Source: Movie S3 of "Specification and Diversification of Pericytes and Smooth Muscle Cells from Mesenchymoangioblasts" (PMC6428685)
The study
The authors differentiate human pluripotent stem cells in culture, through mesodermal colonies, into mural cells (pericytes and smooth muscle cells) and mesenchymal stromal cells. They compare the cell types' markers, gene expression and behaviour, including how each one behaves alongside endothelial cells.

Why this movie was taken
It is part of an in vitro vascular tube assay in which human umbilical vein endothelial cells (HUVECs) are cultured on Matrigel in EGM2 medium with one mural cell type. Here the added cells are immature smooth muscle cells (imSMCs), the proliferative type, derived from H9-EGFP human embryonic stem cells. Green is EGFP and marks the imSMCs; it is a cell label, not an activity reporter. HUVECs carry no colour and are seen only in the grey transmitted-light image. Single panel, time-lapse; the printed clock (red, lower left) runs from 0 to 30 hr. A scale bar is drawn at lower right, but its length is not given for the movie.

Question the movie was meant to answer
How do the HUVECs and imSMCs arrange themselves relative to each other over time, and what happens to any tubular structures in the coculture?

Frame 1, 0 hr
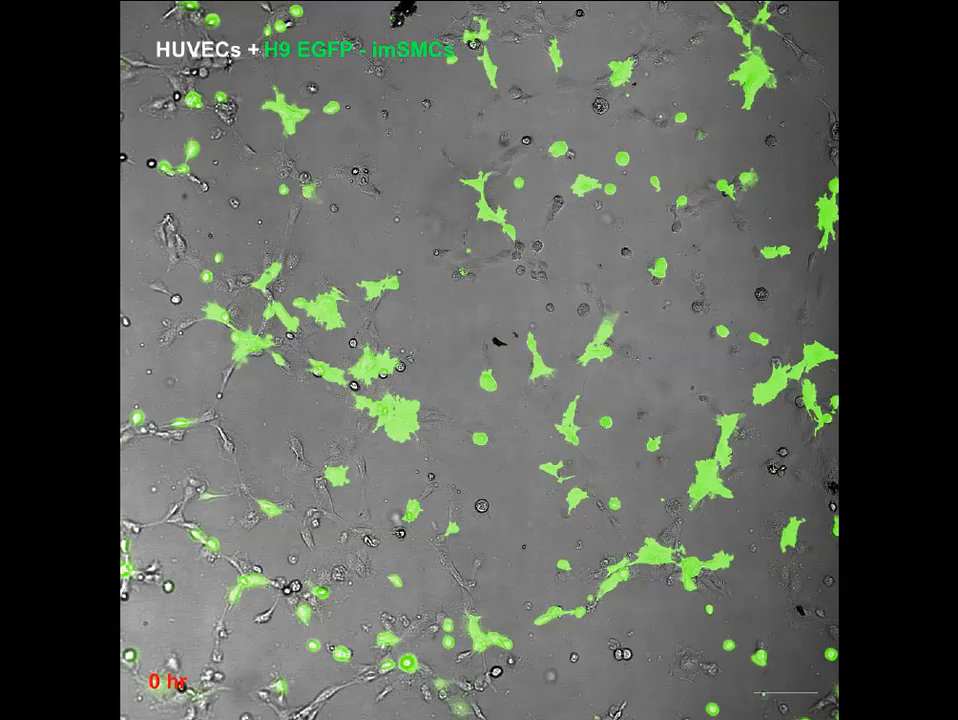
This coculture pairs two cell types that build a vessel wall together: HUVECs, which form the endothelial lining, and imSMCs, proliferative mural cells marked here by EGFP. On Matrigel, a laminin-rich basement-membrane gel, endothelial cells typically attach, elongate, pull on the matrix and join into cords within hours. Endothelial PDGF-BB is one signal that draws mural cells to such cords, although in 3D collagen arterial smooth muscle cells answered it far more weakly than pericytes did (PMC11219904). Mural cells may brace cords or, if strongly contractile, pull them together. The movie asks which happens with imSMCs, and whether the network lasts.

Assembly has already begun at clock 0, so this is not the moment of seeding. Where cells are denser, unlabelled cells, presumably HUVECs, have stretched into spindles and joined end to end in thin, branching cords, some with EGFP-positive imSMCs already in line. Elsewhere the HUVECs are scattered, many still round, and the cords are missing, because neighbours are too far apart, have not yet spread, or both. The imSMCs are equally mixed: some remain round, while others have spread with ragged, protrusive edges and gathered into patches or short chains. Bright EGFP merges touching cells, so their number in a patch is uncertain. No closed network exists yet, and a single frame cannot show whether imSMCs were recruited to cords or simply landed there; nor can it reveal lumens.

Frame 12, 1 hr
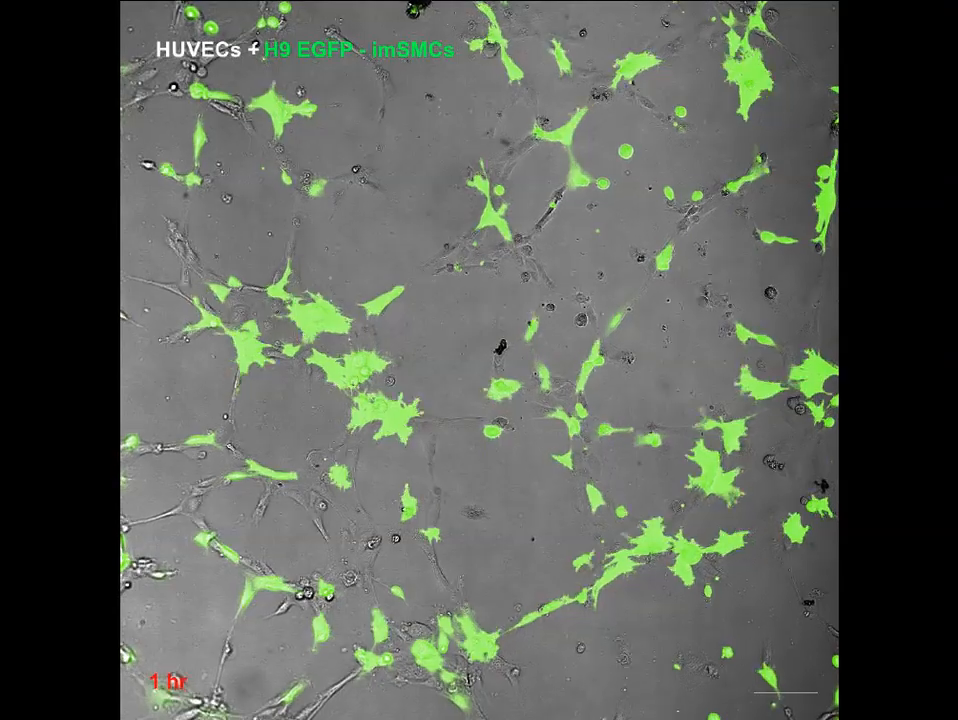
Cells in the sparser region are now linking up: HUVECs there have flattened and put out thin processes, and fine strands cross gaps that were empty at clock 0. Incomplete spreading, and not distance alone, had therefore held cords back there.

The imSMCs take part in the linking rather than waiting for a finished cord. Several round ones have spread or elongated, and in the upper centre two have stretched toward each other and, with neighbouring HUVECs, outline an open loop. At the lower centre, an imSMC at the end of a chain has extended until the chain meets the next cluster. Actin-driven protrusion and integrin grip on laminin probably power this, with gel tension perhaps guiding cells toward one another; an hour is too short for division to explain it.

Contacts are still provisional: imSMC patches toward the right touched briefly, then separated. Larger patches keep ragged, active edges and have not narrowed into cords.

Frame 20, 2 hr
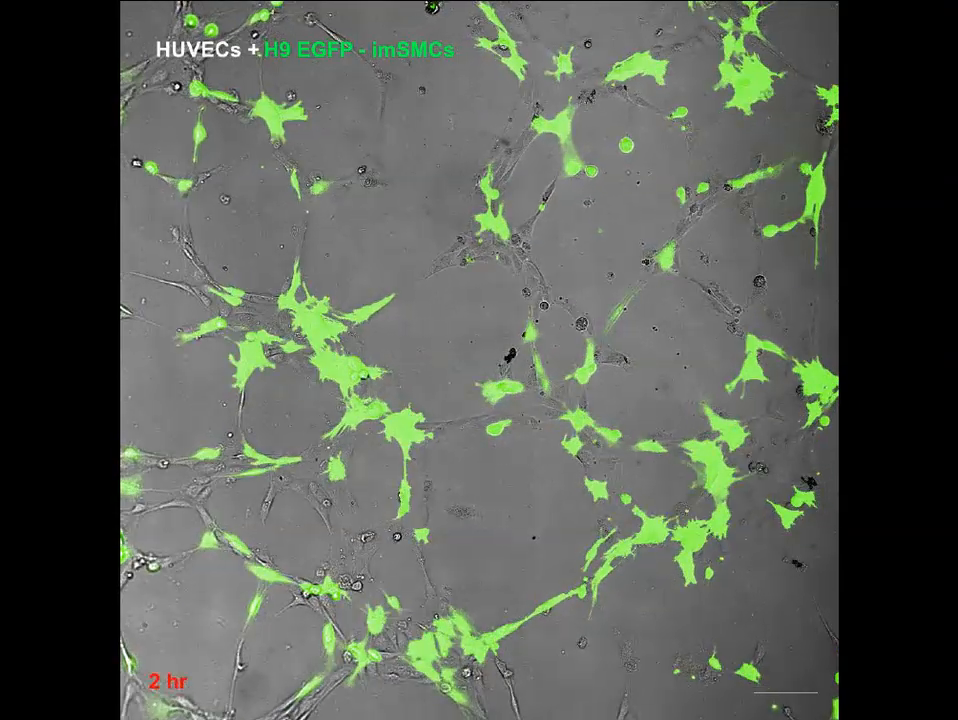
The imSMCs are now joining into multicellular bands that form part of the network's framework. On the right, a cell at the end of the lower chain swings toward the patch above, touches it about midway through the hour and stays attached, completing a broad arc. This contact lasts longer than the earlier one there. Left of centre, separate patches have merged into a diagonal band, whose lower end now reaches a neighbouring imSMC through a thin process. Rearrangement of existing cells explains this; cadherin adhesion probably stabilises the contacts, and actomyosin tension may straighten them.

HUVECs add connections too: below the upper-central loop, they extend a strand toward imSMCs further down. Along established cords at lower left, imSMCs have slimmed into spindles following the cord, suggesting guidance by the HUVECs or by strained matrix. Remodelling continues, since one imSMC has pulled away from the left patches, and many imSMC groups remain broad and ragged.

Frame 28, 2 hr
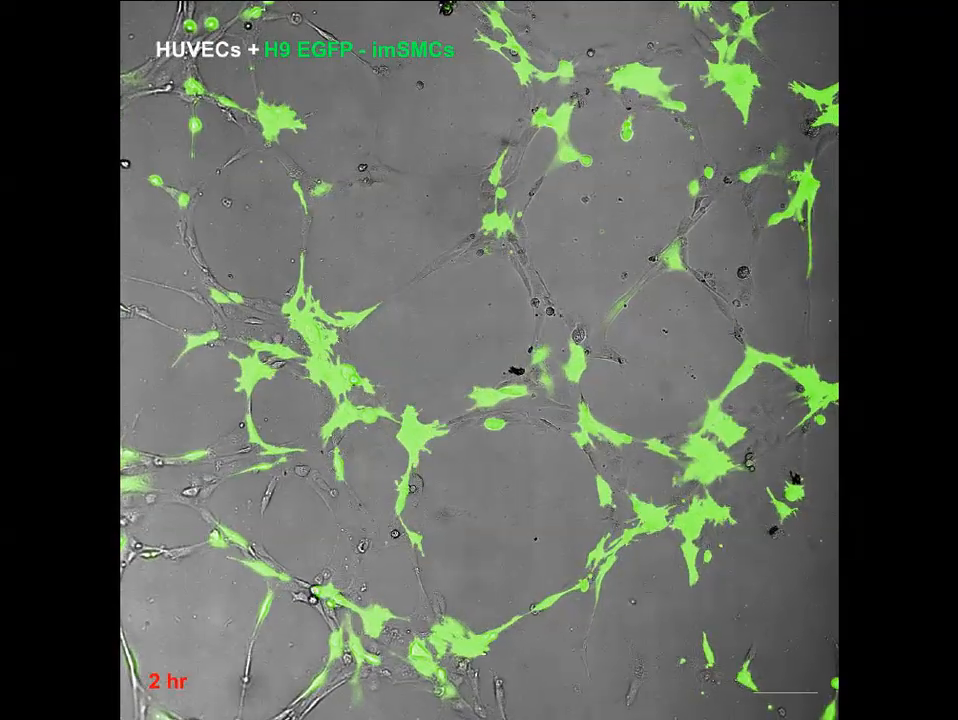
The coculture is starting to enclose meshes, with HUVECs and imSMCs each supplying parts of the same boundary. On the right, the HUVEC strand from the triangular imSMC extends until it reaches an imSMC patch below, while that patch lengthens and fuses its outline with the next imSMC group. At left, an imSMC stretches down to a spindle-shaped neighbour, nearly ringing a small gap. In the lower centre, the descending imSMC chain joins a small cell that has elongated toward the cluster beneath.

HUVECs around the upper-central junction also narrow and align into cords, suggesting that tension is drawing broad cells into load-bearing strands. Matrix pulling and cell contraction could both contribute.

The broad right-hand arc does not last. The contact between its upper and lower imSMC groups narrows progressively to a fine neck and lets go, or nearly so, by the end of this interval, even as the upper group gains a new partner. imSMC contacts therefore remain exchangeable, probably because young adhesions yield when neighbours pull.

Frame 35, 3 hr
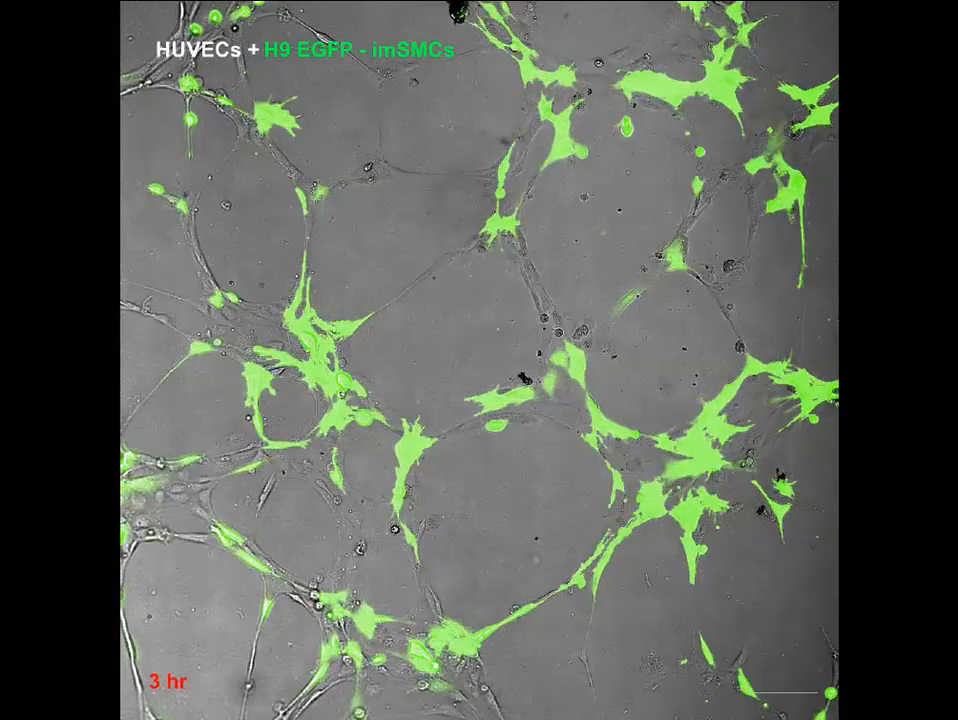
The network is moving from provisional linking to tightening: HUVECs are drawn into taut strands while imSMCs fuse into longer bands around the meshes. The clearest case is the HUVEC bridge below the upper-central junction, where broad, faint cells have thinned into a straight strand ending at the tip of the left imSMC band. HUVECs below the triangular imSMC narrow in the same way. Opposing contraction by anchored cells probably produces this; gel recoil could contribute, but tension is not measured here.

Two imSMC patches at the upper right extend toward each other and merge late in the interval, and another pair joins just below them. In the centre, an imSMC links to the chain beneath, extending the mesh wall. At left, imSMCs close the small ring, which shrinks slightly. HUVECs still supply several spans alone, so imSMC coverage is partial. Both cell types build the walls, but no lumen can be inferred.

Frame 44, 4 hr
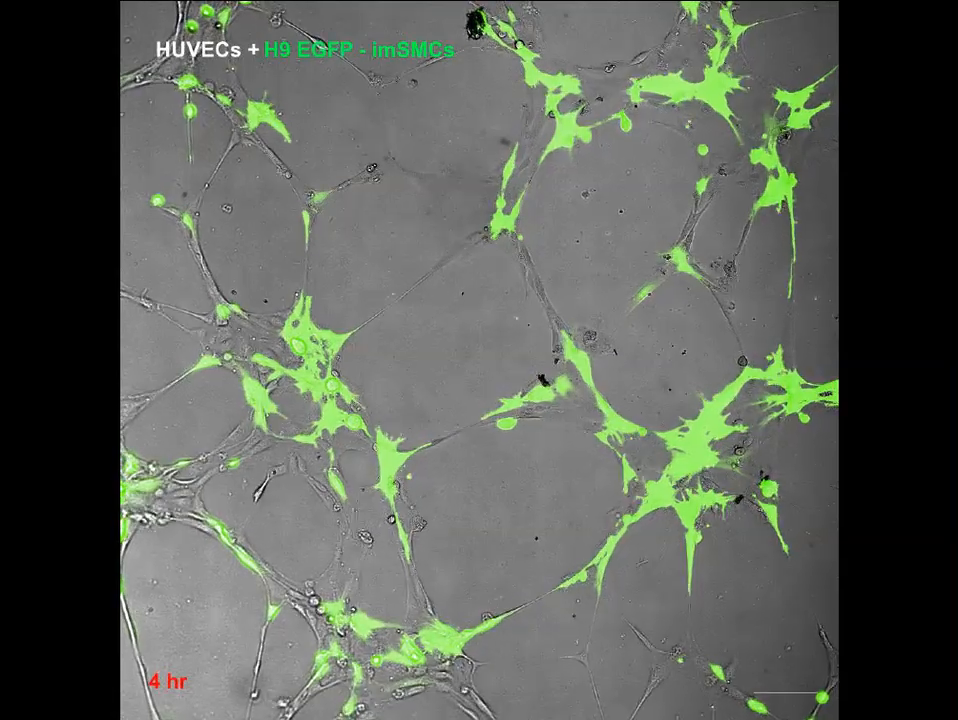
The network is now under enough tension to trade weak links for stronger ones, and the imSMCs adjust with it. In the upper right, a round imSMC becomes teardrop-shaped and joins the patch beside it through a thin process by mid-interval, while the broad HUVEC nearby narrows into a cord between imSMC groups. In the centre, an imSMC leaves its neighbour and tapers onto the end of the HUVEC strand, suggesting that pull along the strand guides it.

Other spans thin. The lower-central imSMC bridge parts into two groups joined only by a fine, largely unlabelled strand; whether that is a HUVEC or a thinly stretched imSMC is unclear. The HUVEC link between the upper-left and upper-central junctions fades to a faint trace; it may be thinning or lifting out of focus, and no free, recoiled end appears, so it has not clearly detached. The left imSMC band draws back its long upward process and compacts, while the imSMC beside it shifts toward it. Actomyosin contraction against uneven anchorage would explain both the firm and the failing links. HUVECs at lower right are still extending new strands, so assembly and pruning overlap.

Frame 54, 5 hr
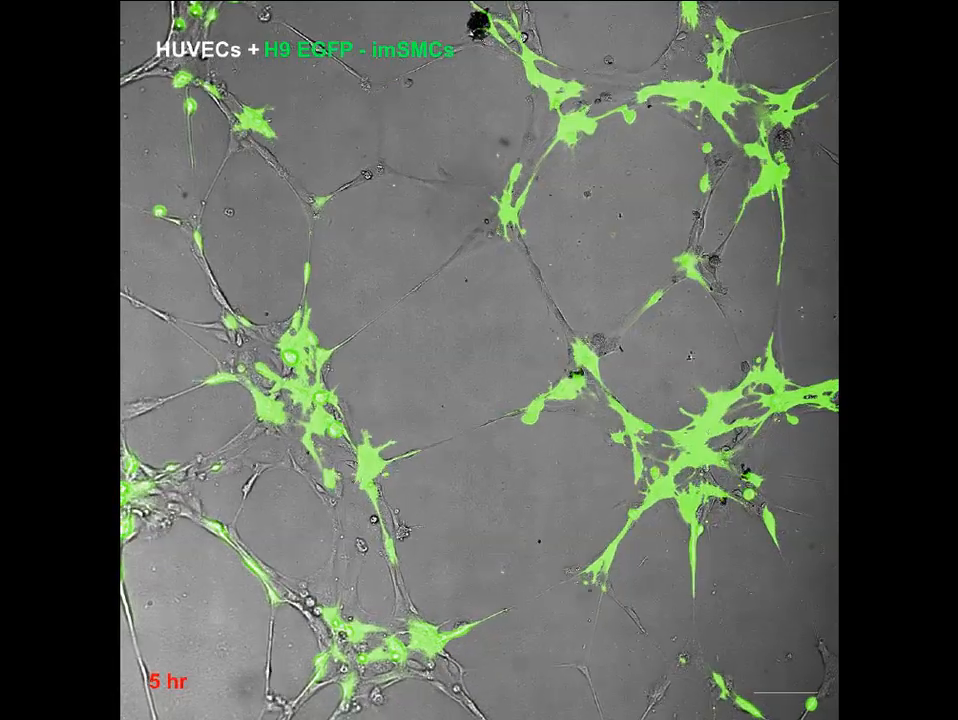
The network is now coarsening: the imSMCs gather into compact nodes, and the spans between them either consolidate or thin toward failure. The left imSMC band draws together and its small gap collapses, so the ring I described was no lasting mesh. A spindle-shaped imSMC below shortens into the band, and another slides steadily down the HUVEC strand above it, evidence that imSMCs use HUVEC strands as tracks.

The same gathering stretches the spans. The central imSMC pair and the one facing it draw apart, leaving a longer, thinner strand. The lower-central bridge dwindles to a barely visible thread as both imSMC ends draw back. Actomyosin contraction outpacing new adhesion would explain this, though active migration could contribute.

Elsewhere, linking continues. The upper-right imSMC patches join, and the imSMC below the triangular one elongates until a fine process reaches the central junction, nearly enclosing a large mesh.

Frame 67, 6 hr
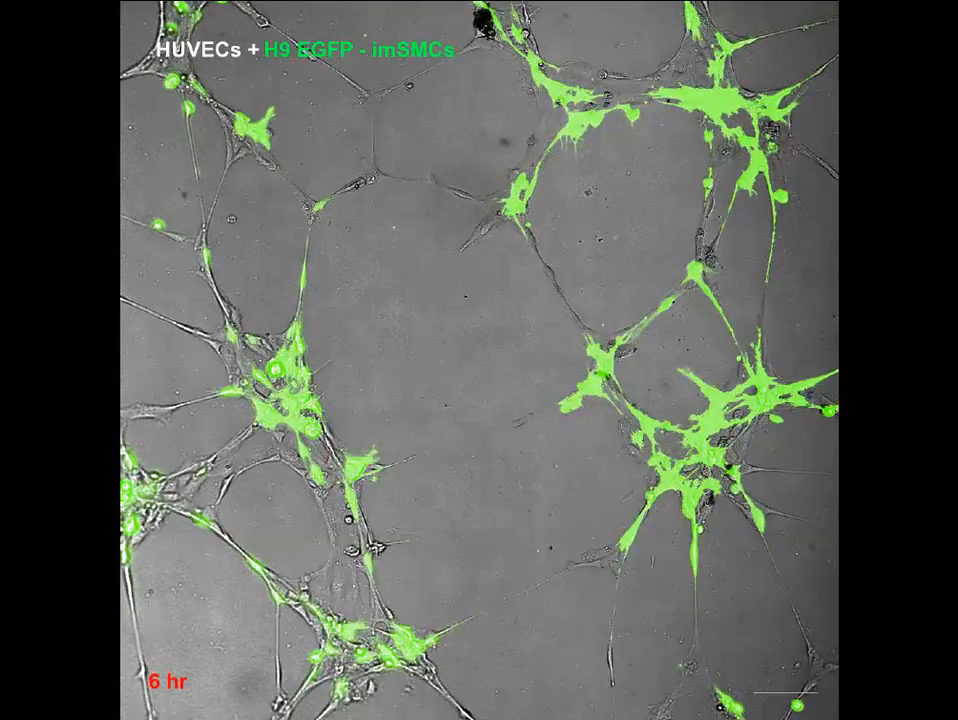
The network now splits where tension exceeds adhesion, while links along existing strands strengthen. The long HUVEC bridge between the left imSMC band and the upper-central junction and the strand spanning the central gap both give way early in the interval, within roughly ten minutes of each other, and their ends draw back to tapered stubs. Such close timing would fit load passing from one span to its neighbour, though that is a guess. With the lower-central gap still open, the left and right groups now connect mainly through the upper HUVEC strands, including a clearly visible link between the upper-left and upper-central junctions that borders a polygonal mesh. Contracting nodes probably overload long, thin spans; recoil fits tension but does not measure it.

On the right, a narrow imSMC process emerges from beneath the triangular imSMC, either its own arm or a second cell pressed against it. It steadily follows a faint HUVEC strand until it meets, or nearly meets, the imSMCs below, dividing a large mesh. This supports HUVECs as guides for imSMCs. Nearby HUVECs compact against the triangular cell's body.

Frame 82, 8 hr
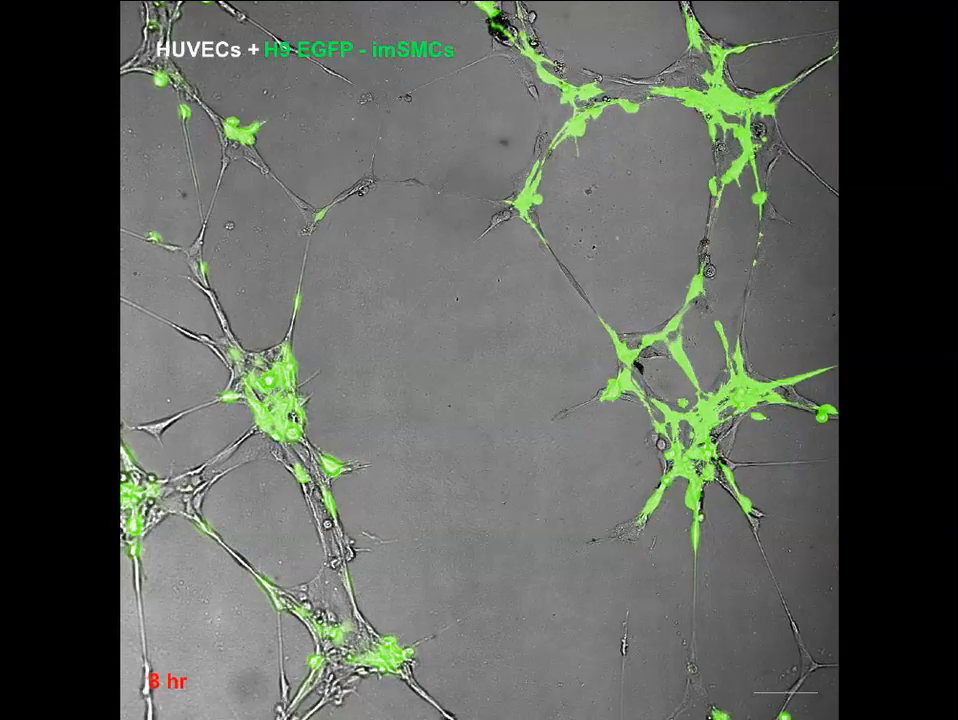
The imSMCs are swapping partners as the right-hand group contracts. The narrow link below the triangular imSMC thickens, lets go of that cell's body late in the interval and shortens onto the lower group, so it is probably a separate, stretched imSMC rather than an arm of the triangular cell. A neighbouring imSMC meanwhile extends a broad arm steadily upward until it joins the bridge to the central junction, dividing the mesh again at a new place. That junction also shifts inward and the surrounding mesh shrinks, consistent with shared actomyosin pull.

Along the far-right strand, the long imSMC process breaks into separate EGFP-positive beads while the HUVEC strand remains, so losing an imSMC extension need not break the endothelial link.

Elsewhere pruning dominates. HUVEC sides of the upper polygonal mesh fail, opening it. The link from that mesh to the upper-central junction parts, or thins beyond view, around 7 hr, then reappears as a fine thread by 8 hr, so HUVECs may be re-bridging it. The left imSMC band compacts further, with its HUVEC cords still attached.

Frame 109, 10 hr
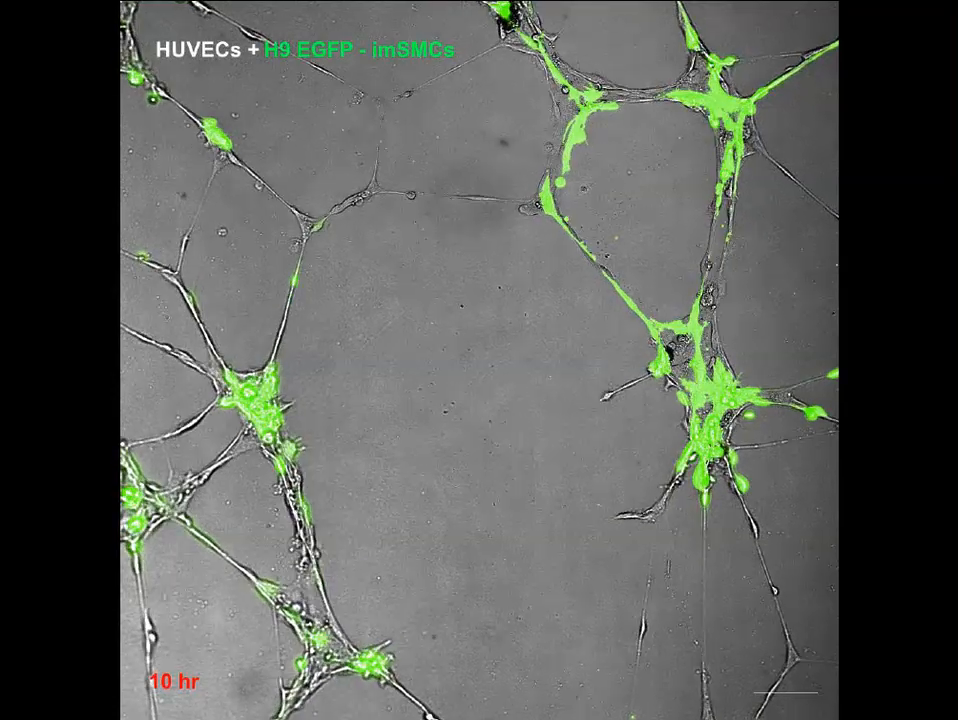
The network is now consolidating by zippering: neighbouring cords merge into fewer, thicker ones as their anchoring nodes contract. The parallel HUVEC cords below the left imSMC band close into one bundle, and the two strands at right draw nearly together. Adhesion between cords pulled taut by shared nodes would explain this, but fusion into a lumen cannot be seen.

The right-hand imSMCs keep drawing together. The imSMC dividing the small mesh first lets go of the lower group while keeping its new upper attachment, then shortens and broadens, and finally rejoins as the groups converge, almost closing the mesh. An imSMC above extends steadily up the HUVEC strand, leaving most of it covered, the clearest case yet of guided mural spreading.

Coverage retreats elsewhere. The long arm at far right separates and slides outward along a HUVEC strand, and the lowest imSMC withdraws its tail while the fine strand beneath persists. The upper-central imSMC chain thins and parts, or nearly so, above its junction.

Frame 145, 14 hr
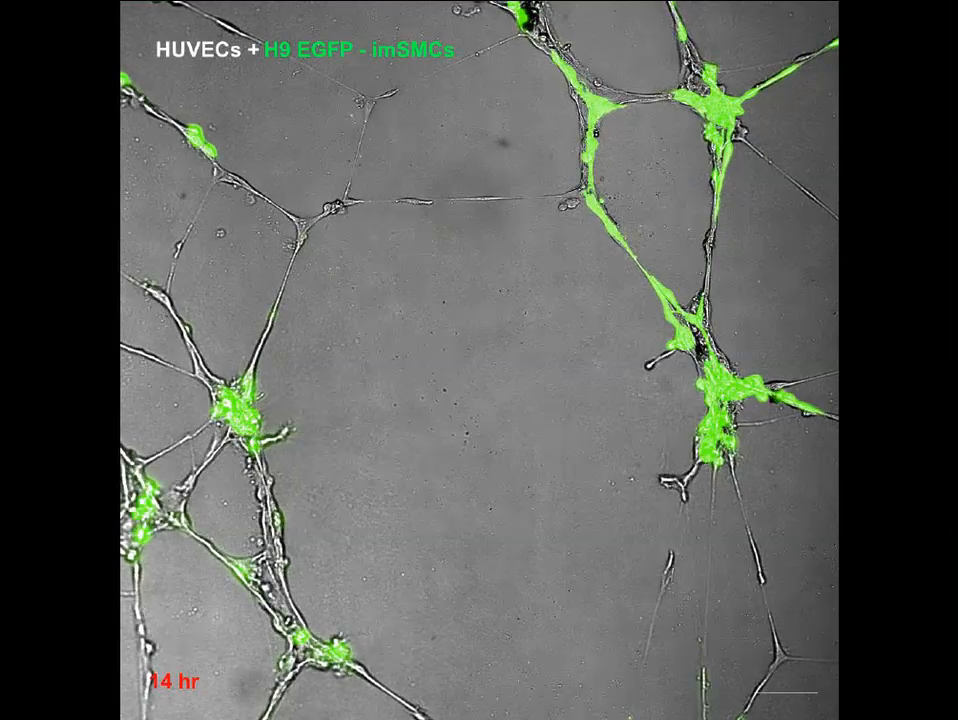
The network is now simplifying around surviving cords, with HUVEC strands preserving routes along which imSMCs can reconnect. The paired HUVEC cords on the right side of the large mesh finish zippering into one by about 12 hr, then stay together, while imSMCs above hug the merged cord. Opposite them, the imSMC chain I described as parted or nearly so rejoins by 14 hr; unlabelled material, probably HUVEC, had spanned that gap, so the mural break did not open the vessel-like wall.

The rejoined wall moves inward, narrowing the mesh, and the small one beneath it nearly closes. The lower imSMC group withdraws ragged edges into a compact node, yet one rounded imSMC beside it elongates along a HUVEC strand into a tapered arm. Contraction and guided spreading therefore coexist. At left, the imSMC nodes compact and shift away from the central gap, and thin, sparsely covered HUVEC cords remain. Uneven actomyosin pull is the likely driver, but persistence alone does not show that imSMCs stabilise these cords.

